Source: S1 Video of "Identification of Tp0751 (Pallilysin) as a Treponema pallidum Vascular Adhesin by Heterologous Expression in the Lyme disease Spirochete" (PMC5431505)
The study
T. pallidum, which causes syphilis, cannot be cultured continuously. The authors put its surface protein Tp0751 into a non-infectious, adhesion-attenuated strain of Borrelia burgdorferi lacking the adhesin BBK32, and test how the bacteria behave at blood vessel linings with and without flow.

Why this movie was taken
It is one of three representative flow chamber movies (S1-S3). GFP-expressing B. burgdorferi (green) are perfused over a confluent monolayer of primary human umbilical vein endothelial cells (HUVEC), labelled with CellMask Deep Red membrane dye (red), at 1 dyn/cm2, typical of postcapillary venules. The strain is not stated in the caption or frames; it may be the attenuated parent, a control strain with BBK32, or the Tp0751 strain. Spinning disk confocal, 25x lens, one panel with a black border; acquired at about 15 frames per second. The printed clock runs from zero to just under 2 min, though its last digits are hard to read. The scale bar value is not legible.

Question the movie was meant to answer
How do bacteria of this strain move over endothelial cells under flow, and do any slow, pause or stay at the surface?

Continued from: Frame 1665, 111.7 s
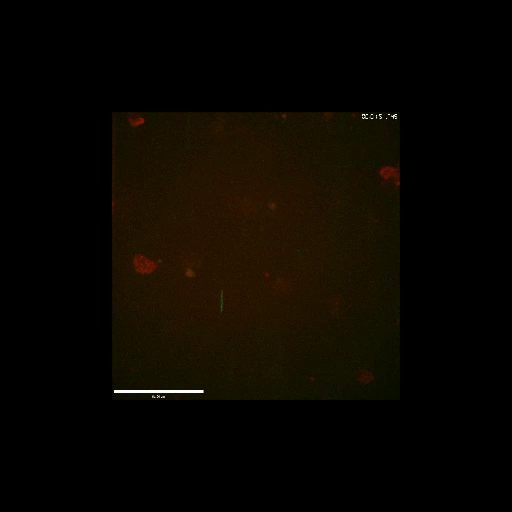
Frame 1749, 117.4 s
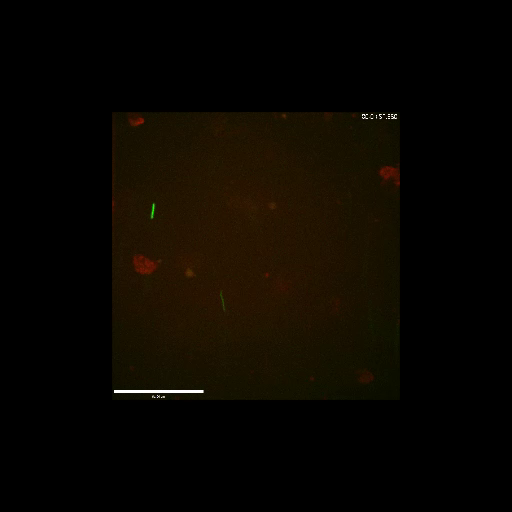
The held spirochete stays anchored past 117 s, almost the whole recording, without visible creep, and swings once more about its adhesive site. It crosses to the reversed side by 112.2 s, leans furthest in the steady part of the swing at 113.6 s, and straightens by 115.0 s. After one sharp kick farther to the same side at 115.2 s it flips across the flow axis by 115.6 s, then keeps the original lean to 117.4 s. The upper tip moves opposite to the lower by less than a quarter as much, so the adhesive region probably lies in about the upstream quarter. Drag may straighten the body, but flagellar bending or uneven flow probably carries it past the axis. The faint passing bacterium just upstream at 116.4 s arrives after the flip and did not cause it.

A very bright bacterium, shorter than the held one, is upstream at 117.4 s. It has moved more than four held-cell lengths downstream since 117.2 s, so it is being transported in spite of its sharp outline. Its pace is at the slower end for passing cells, as expected for one low in the shear flow. Lasting adhesion remains proven for one cell, which cannot identify the strain or adhesin.

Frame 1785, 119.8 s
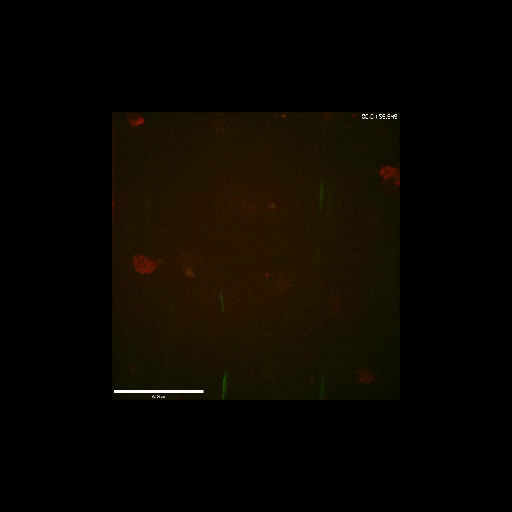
The held spirochete is still anchored at 119.8 s, so its adhesion has resisted drag for essentially the whole recording, about two minutes, with no visible creep. It keeps the lean reached at 117.4 s, but its lower end eases slightly toward the flow axis while its upper end barely moves. That fits drag slowly realigning a body gripped toward its upstream end, though the change is too small to refine where the adhesion lies.

The very bright bacterium upstream advances another five held-cell lengths by 117.6 s and is gone by 117.8 s, so it was carried past without a pause. A sharp, tailed cell at 118.6 s also leaves within 0.4 s. A broad, slanted GFP body, perhaps tumbling, appears upstream of the held cell at 119.4 s and is gone by 119.8 s, leaving the anchorage undisturbed.

Overall, most bacteria are carried past and one holds firmly without dragging. Rare, stable adhesion could reflect Tp0751, BBK32 or residual adhesins of the parent; this movie alone cannot distinguish them.

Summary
*B. burgdorferi* is carried over endothelium by shear and stays only where adhesive bonds balance drag. One spirochete was already attached at 0.0 s and held to 119.8 s. It did not creep downstream: both ends stayed within about a twentieth of a body length along the flow. Its body swung like a weathervane, mostly leaning to one side by up to about 25 degrees but crossing the flow axis repeatedly (for example 17.5, 30, 57.6, 71.5, 75.7 to 81.4 and 112 to 115.4 s), often within 0.2 to 0.4 s. In these swings the upper end moved opposite to the lower and by less, so the grip lies in the upstream quarter to third of the cell. That site moved sideways in small steps, totalling about an eighth of a body length.

Other bacteria moved toward the lower edge, typically four to eight held-cell lengths per 0.2 s. Several crossed the held cell's position without dislodging it (42.7, 88.9, 100.7 s). The HUVEC layer showed no visible response.

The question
The movie answers this partly. Most bacteria pass without a stop: sampled every 0.2 s, no second bacterium was found holding its place for as long as 0.4 s. Sharp outlines did not mean slow travel, since the bright cells at 16.9, 21.0, 85.4 and 117.4 s were all moving. The clearest slow traveller, at 3.0 to 3.8 s, fell from about four to two and a half held-cell lengths per 0.2 s, which could be weak contact or slow flow beside the wall. Tethers shorter than 0.2 s would be missed. One cell stays attached throughout, without dragging. In mouse vessels stationary adhesion is also the rare outcome, about 1% of interactions (PMC2542414). The two companion flow movies show bacteria moving at similar speeds, several cells held in one and none for five seconds in the other, but their strains are unstated too. Neither Tp0751, BBK32 nor a residual adhesin can be credited.

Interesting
1. The gripped site shifts sideways while resisting downstream drag, most clearly after the violent swing at 57 to 61 s. Bonds may break and re-form locally, or the attached membrane patch may slip. I am confident of the shift, but not of its cause. High-speed tracking of both ends in motile and flagella-deficient cells, with flow on and off, would test this.

2. The held cell rests on the wrong side of the flow axis for seconds, then snaps across (75.7 to 81.6 s). Drag alone would align it. A weak second contact that lets go, or flagellar bending, could explain this; some flips occur with no passing bacterium nearby (17.5, 75.7 s). Imaging a labelled flagellar or cell-body marker together with the contact zone would separate these.

3. One cell holds for two minutes while its neighbours leave. It may carry more adhesin, or have found exposed matrix, an endothelial junction or a receptor-rich site; in mice, stationary adhesion occurs mainly at junctions (PMC2542414). Borders are not visible here. Staining adhesin, fibronectin and junctions at many attachment sites, and comparing strains, would test this.

4. Passing bacteria tumble: cells followed at 62.7 to 63.1 s and 100.3 to 100.9 s reverse their slant while carried along. Tumbling could bring a cell end within receptor reach, but neither cell was captured. Fast volumetric imaging could show whether tumbling precedes capture.

